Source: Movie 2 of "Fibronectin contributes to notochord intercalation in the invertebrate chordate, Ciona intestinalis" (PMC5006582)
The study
The authors ask whether the tunicate Ciona intestinalis has a gene for the matrix protein Fibronectin (FN), where it is active, and what FN does while the notochord forms. They target the gene with CRISPR-Cas9 in the notochord lineage and film live embryos.

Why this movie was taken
It is an orthogonal (cross-sectional) view through the early-stage embryo of Movie 1. The embryo was electroporated with a guide RNA against Fn (U6>FNgRNA6), Cas9 driven by the Brachyury promoter (Brac>nls::Cas9::nls) and Brac>GFP. Green: GFP in notochord lineage cells; the related figure describes GFP on both sides of the embryo. Red: most likely the membrane dye FM4-64. Filming starts around the late neurula stage. Single panel, confocal, no control embryo shown; grey areas lie outside the imaged volume. 9 frames, 10 min apart, printed clock 0 to 80 min; the colour bar at bottom right marks time. Scale bar 10 µm. The orientation of the section is not stated.

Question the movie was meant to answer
Do the shape, position and layering of the GFP-labelled notochord cells, seen in cross-section, change during filming, and if so how?

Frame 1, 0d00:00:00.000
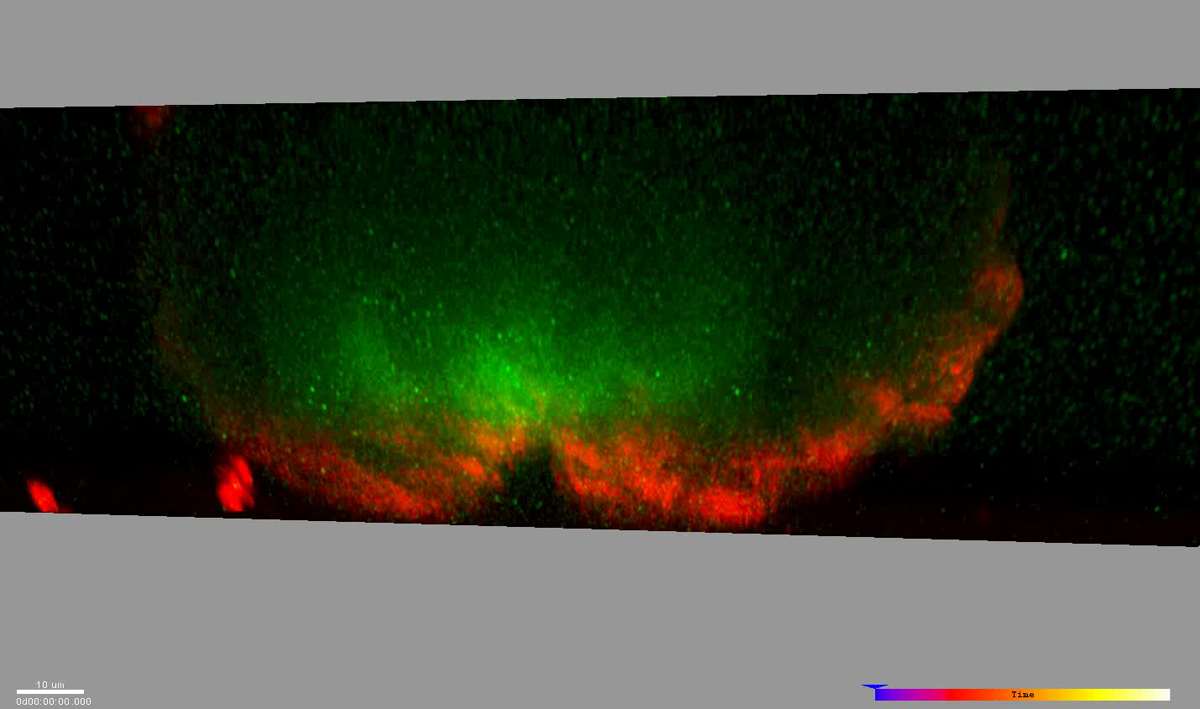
The Ciona notochord is built from just 40 cells. In normal embryos, a sheet beneath the neural plate narrows and folds inward as its cells exchange neighbours, interleaving into a single-file rod that later stiffens and lengthens the tail. In Ciona, laminin-rich matrix around the notochord makes protruding cells stop and flatten when they reach its edge (PMC4892338). Here the Brachyury promoter drives Cas9 in the notochord lineage to cut Fn, so the movie asks whether these cells still converge and layer properly when they may lack their own Fibronectin. Editing is probably mosaic, and GFP marks cells that took up the reporter, not proven mutants.

At the start, the notochord lineage lies inside the embryo as a broad domain rather than a compact rod. GFP is strongest near the midline and spreads to both sides, with a second, weaker concentration on one flank, suggesting convergence is incomplete. The membrane dye outlines the outer tissue, which dips into a cleft directly over the strongest GFP. That cleft is probably the neural groove of a late neurula, which would make this the dorsal side. Matched to the face-on companion movie of this embryo, the section cuts nearly square across the long axis, so its width here is close to true left-right width. Individual notochord cells cannot be resolved because the signal blurs with depth, so their number of layers remains undetermined.

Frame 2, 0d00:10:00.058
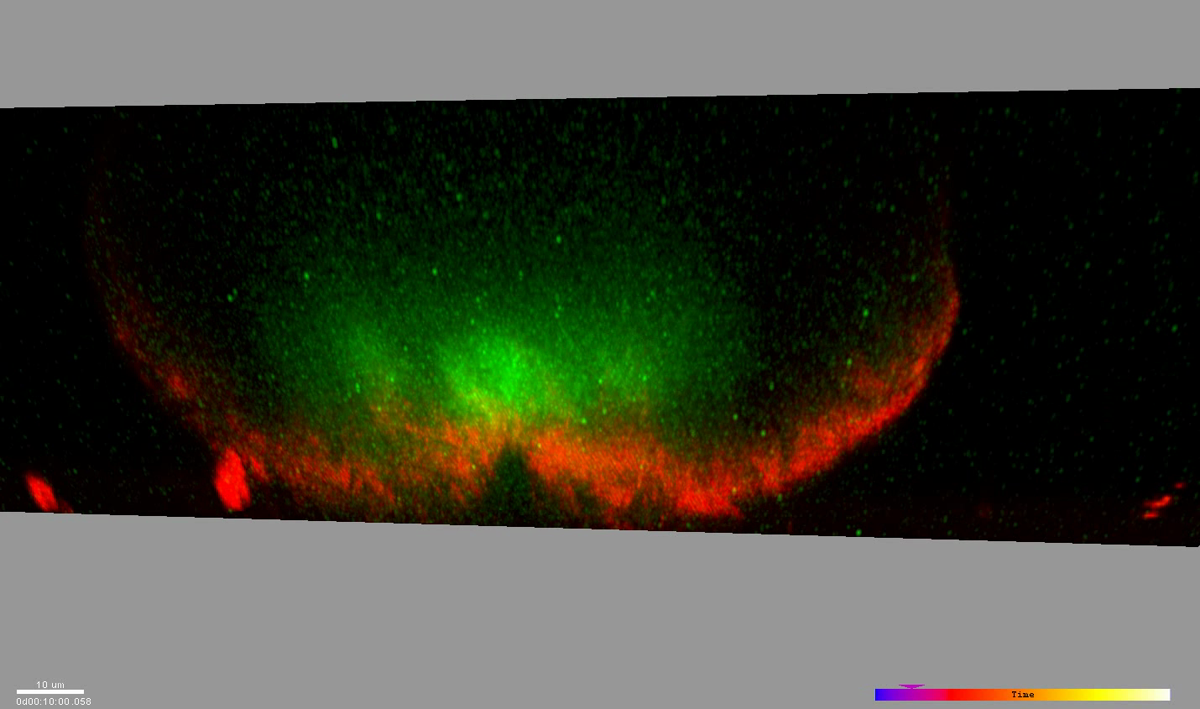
The notochord lineage remains a broad domain with its densest part under the cleft, so these ten minutes bring little convergence. The central GFP concentration now looks rounder and better set off from the surrounding haze, while weaker signal persists on both flanks. Notochord cells may be gathering at the midline, but one interval of blurred signal cannot separate that from a small change in the level being viewed.

The clearer change is in the covering tissue. The epidermis on one flank goes from lumpy, with bulging cells and a notch, to a smooth, continuous curve. Both flanks also shift sideways the same way by about 9 µm, leaving the embryo's width almost unchanged, while the cleft and GFP core barely move. The embryo is therefore not narrowing; it has probably settled or turned slightly, bringing the midline closer to its centre. The cleft stays open, so the presumed neural groove has not visibly closed.

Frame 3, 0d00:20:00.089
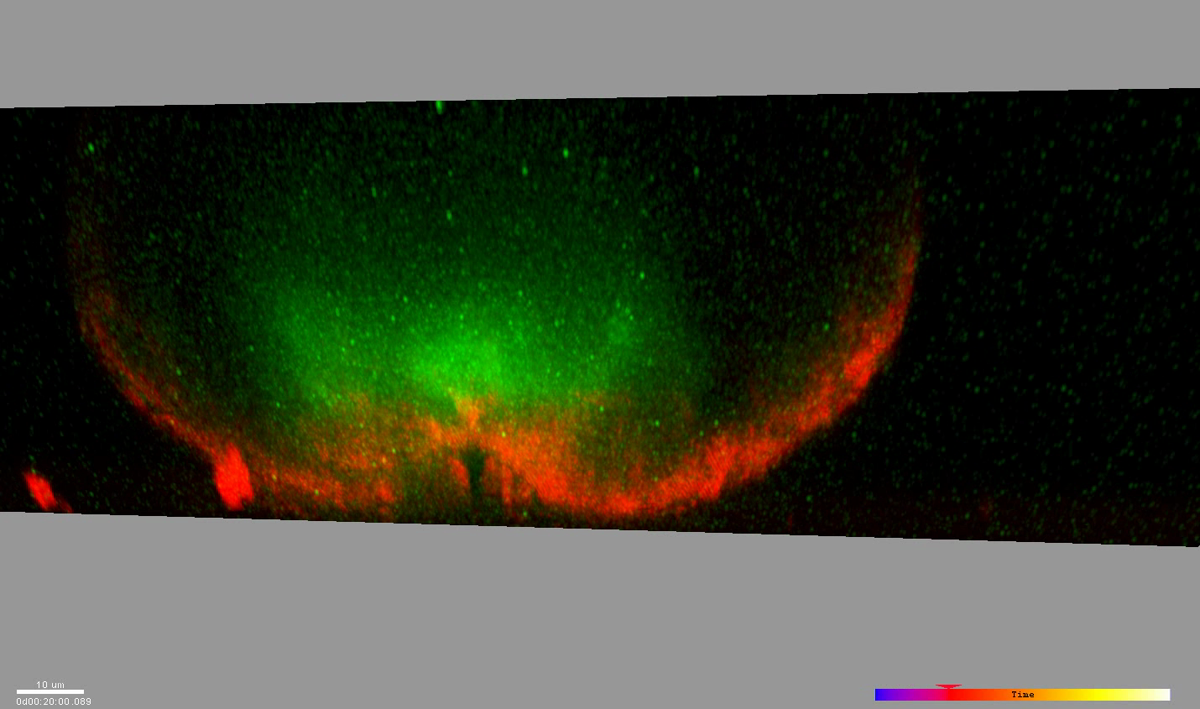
The tissue around the presumed neural groove is drawing together while the notochord lineage beneath it stays broad. The wide, wedge-shaped cleft has become a narrow slit with dye-marked walls on both sides, and membrane now peaks above its tip, against the GFP domain. In normal ascidian embryos, the neural folds meet and the epidermis zips closed over them, so this probably shows closure under way, although a section crossing a slightly different level could look similar.

The notochord lineage begins to lie deeper. The GFP core sits 2–3 µm further into the embryo than at 10 minutes, away from the groove, as expected if the notochord plate is folding inward or the thickening neural tissue is pushing it down; embryo tilt could contribute. Notochord cells show no clear convergence from side to side: the central GFP concentration is flatter and less distinct than before, with weaker patches persisting on both flanks. The core and cleft have shifted sideways together by roughly 6 µm, in the same direction as both flanks, while dye-bright material outside stays put. This means that the embryo itself has moved, and the shift is not cell migration toward the midline. Notochord layering remains unresolved.

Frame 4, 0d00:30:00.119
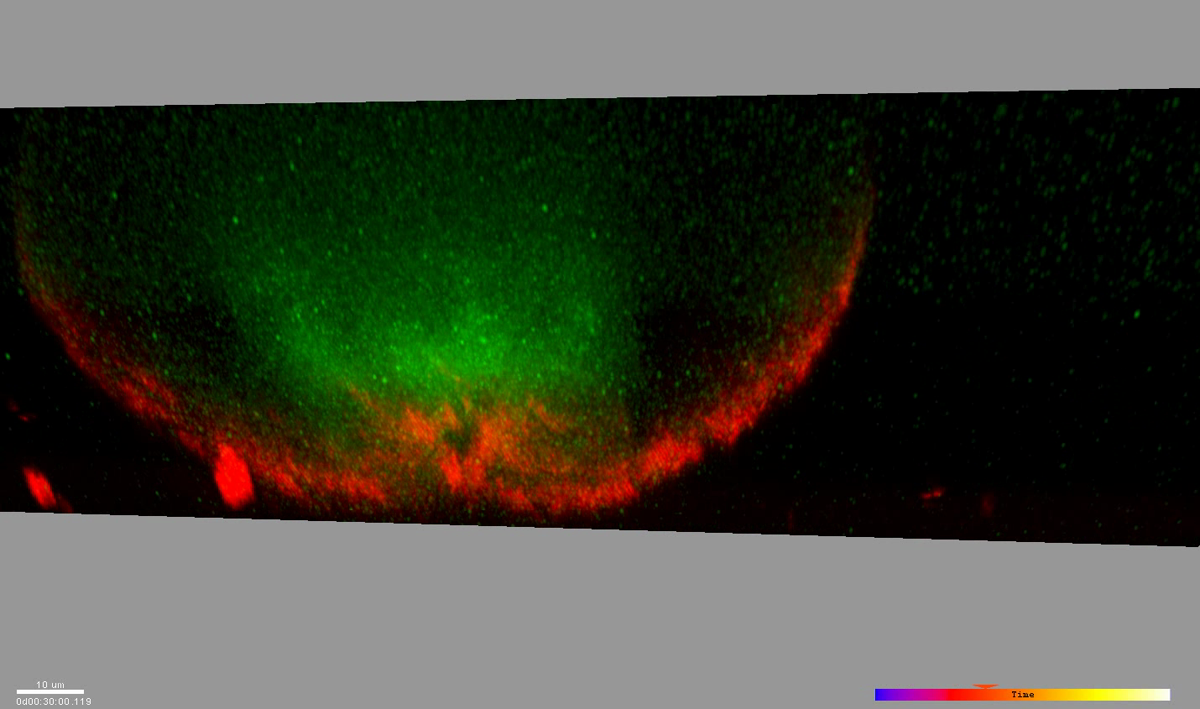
The presumed neural groove now appears to be sealing into a tube. The open slit of ten minutes ago has become a small dark space enclosed by dye-marked membrane, with a membrane seam between it and the embryo surface. In normal ascidians the neural folds meet and the epidermis fuses over them, leaving a lumen inside. This frame strengthens the closure reading, although the surface dye is weak at the seam, so complete fusion is not shown. Closure normally runs from tail to head (PMC12752508), so a small tailward slip of the section as the embryo moves could exaggerate it.

The notochord lineage may be starting to fold and converge. It forms a broad, shallow arch whose crest lies at the midline, under the neural tissue, and whose sides bend away into the embryo; both sides now lie about 3 µm deeper than the middle, up from about 1 µm. That is the direction in which a normal notochord plate invaginates toward the archenteron, although the blurred signal makes the curve approximate. The weaker GFP patches on either side also lie about 6 µm closer together, and one lateral border is sharper, with a dark, unlabelled zone between it and the epidermis. Some of this could come from turning: both flanks shift 6–8 µm the same way while the midline moves only 2–3 µm, and the embryo's width barely changes. The lineage is not a compact rod, and its layers remain unresolved.

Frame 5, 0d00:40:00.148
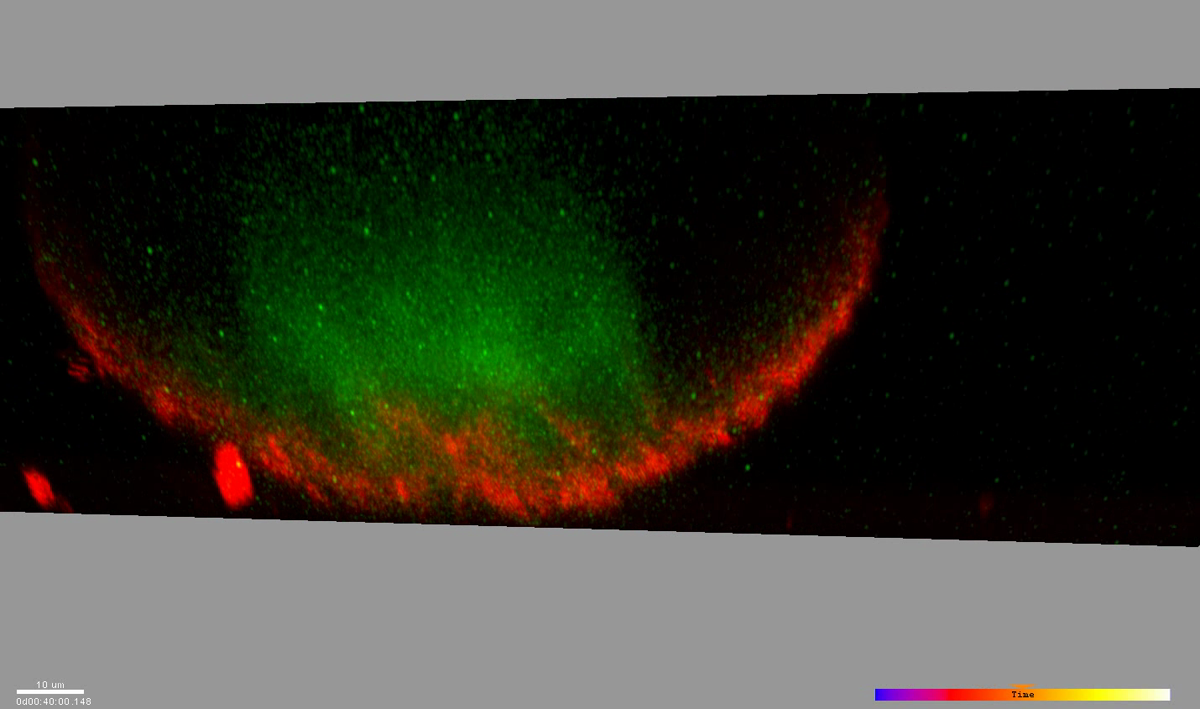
The notochord lineage now stands out as a discrete central block, but it has not become a rod. GFP has sharp borders on both sides, with dark, unlabelled tissue separating it from the epidermis, yet the domain still spans roughly 60 µm, nearly half the embryo's visible width. Background signal outside the embryo has also dropped, so some of this sharpening may come from less haze rather than cells withdrawing inward. GFP is more even across the block, with only a modest midline peak, so the convergence suggested at 30 minutes is not clearly borne out. No cell boundaries or layers can be made out.

Over the neural tissue, the small lumen-like space is no longer visible, and membrane dye runs more continuously across the midline surface. This fits further neural closure, with the epidermis probably sealing over it, though a slightly different section level could also hide the lumen. The flanks and GFP core shift together by only about 2 µm, so embryo drift has slowed.

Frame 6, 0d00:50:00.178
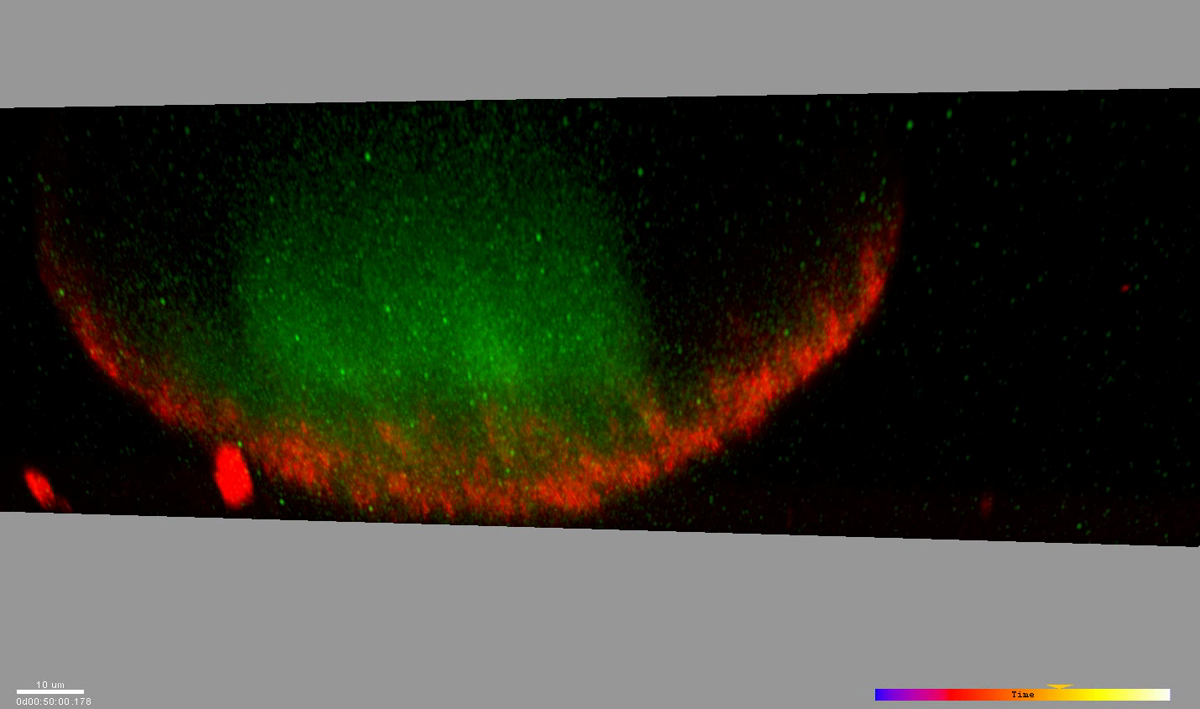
The notochord lineage holds its shape over these ten minutes. The GFP domain still spans about 60 µm with both lateral borders in place, so the cells do not measurably converge in this section. The brightest signal stays near the midline, with a broad shoulder toward one side, but blurring still hides any cell boundaries or layering. In normal embryos convergence continues from neurula into tailbud stages. The lack of narrowing could reflect impaired intercalation after Fn targeting, but without a control, and with such a short interval, it could equally be slow normal progress.

The covering tissue changes more. The epidermis now runs as a smoother, nearly continuous layer across the midline, and the membrane peaks beneath it are fainter, consistent with a closed neural tube under sealed epidermis. On one flank the epidermis flattens and looks patchily thicker, and a dye-marked boundary stands out where the notochord domain's lateral edge meets it. Both flanks shift about 2 µm the same way while the GFP block stays put, probably slight turning of the embryo.

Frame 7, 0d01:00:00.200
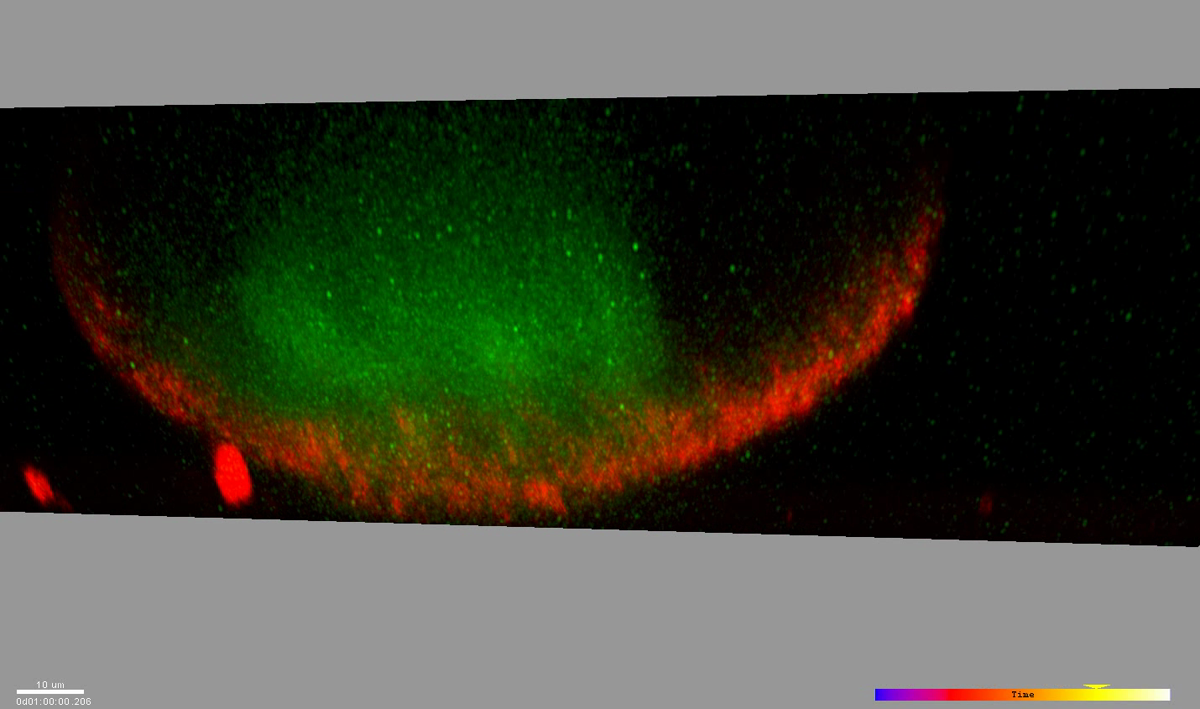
The notochord lineage shows no narrowing along this section, but the section is now a poor gauge of convergence. The face-on companion movie shows the embryo turning by about 9° in these ten minutes, so the fixed plane cuts roughly 25° away from square across the body axis. The GFP domain spans about 60 µm, one lateral edge holding its place and the other sitting 2–3 µm further out; a slanted cut through an elongated plate reads wider than the plate is, so slight true narrowing could be hidden. GFP now looks more clearly two-lobed, with a patch near the midline and another toward one flank. Left and right cell groups that have not fully interleaved could look like this, but so could uneven reporter uptake or groups at different positions along the axis. Individual cells and layers remain hidden.

The epidermis on the opposite flank has smoothed from a patchy, flattened layer into a continuous arc. It also moves outward by about 6 µm, while the other flank shifts only about 2 µm the same way, so the section widens slightly. The embryo's turning under the plane probably accounts for much of this, because the body itself is not broadening in the face-on view. The dye-marked boundary noted at 50 minutes has blended into a diffuse band, so it was not a lasting edge to the notochord.

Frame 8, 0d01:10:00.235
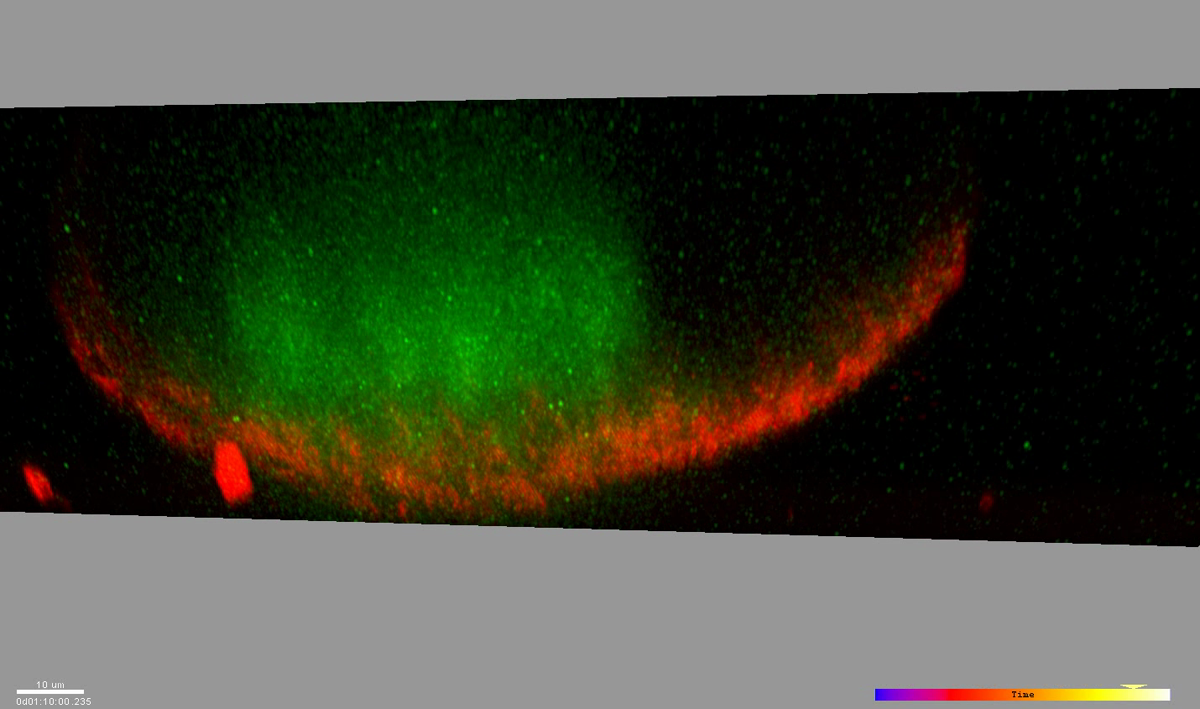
The notochord lineage remains a broad block about 60 µm across along this section, but the embryo has turned by roughly another 8°, and the cut now runs about 35° away from square across the body axis. If the lineage is a strip along the axis, 60 µm on this slant corresponds to about 50 µm from side to side, so a constant reading does not show that convergence has stopped. Both lateral borders shift about 2 µm the same way, which points to embryo movement, not cells closing on the midline. Within the block, the two lobes seen at 60 minutes give way to several uneven GFP patches, still brightest near the midline. These could be separate cells or groups that have not stacked into single file, but mosaic reporter uptake, depth blur and the slanted cut could also produce them. The two-lobed pattern is therefore weak evidence for separate left and right groups.

The epidermis on the flank farther from the notochord block spreads outward by about 4 µm and takes a shallower curve, widening the unlabelled tissue between it and the notochord. The turn probably explains this too, since that end of the section now reaches toward the trunk. The midline covering stays continuous, with no sign of the groove reopening.

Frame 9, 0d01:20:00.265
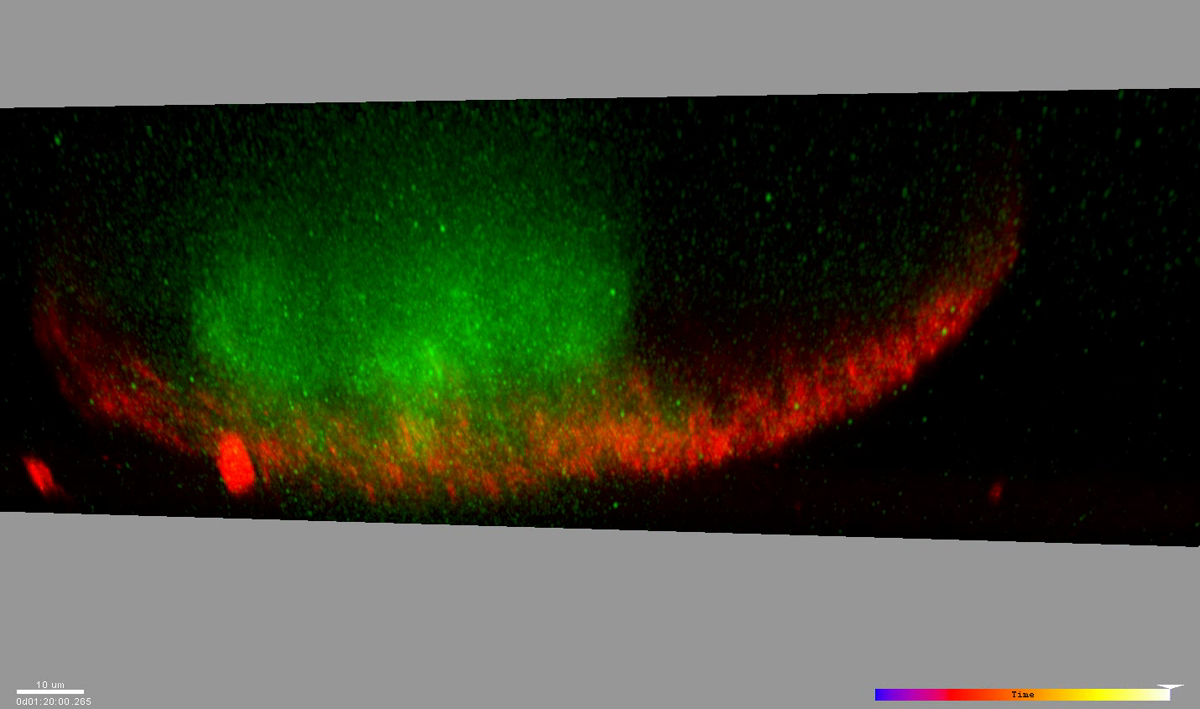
The notochord lineage ends the movie without a visible single-file rod, but its apparent broadening is probably a matter of how the embryo is cut. After a turn of about 10° in this interval, the fixed section crosses the body axis at roughly 45°. The GFP domain spans about 65 µm along that slant, one lateral border having moved out by about 5 µm and the other in by only about 2 µm. If the lineage is a strip along the axis, this is only about 45 µm from side to side, so modest narrowing is possible and widening of the notochord is not shown. A rounded lateral lobe, a central patch and a broader lobe on the other side now have clearer edges. They may be cell groups at different positions along the axis as well as on different sides, and no cell boundaries or layers are resolved. The central GFP reaches into the dye-marked tissue at the midline, where notochord and neural tissue may overlap in depth.

Both epidermal flanks move outward, one by about 3 µm and the other by about 8 µm, as expected when an elongating body is cut more obliquely; the face-on companion view shows the embryo itself becoming longer and slightly narrower. The covering has closed over 80 minutes, but this section can neither establish nor exclude that notochord convergence lagged behind, and it gives no direct support for an effect of Fn targeting.

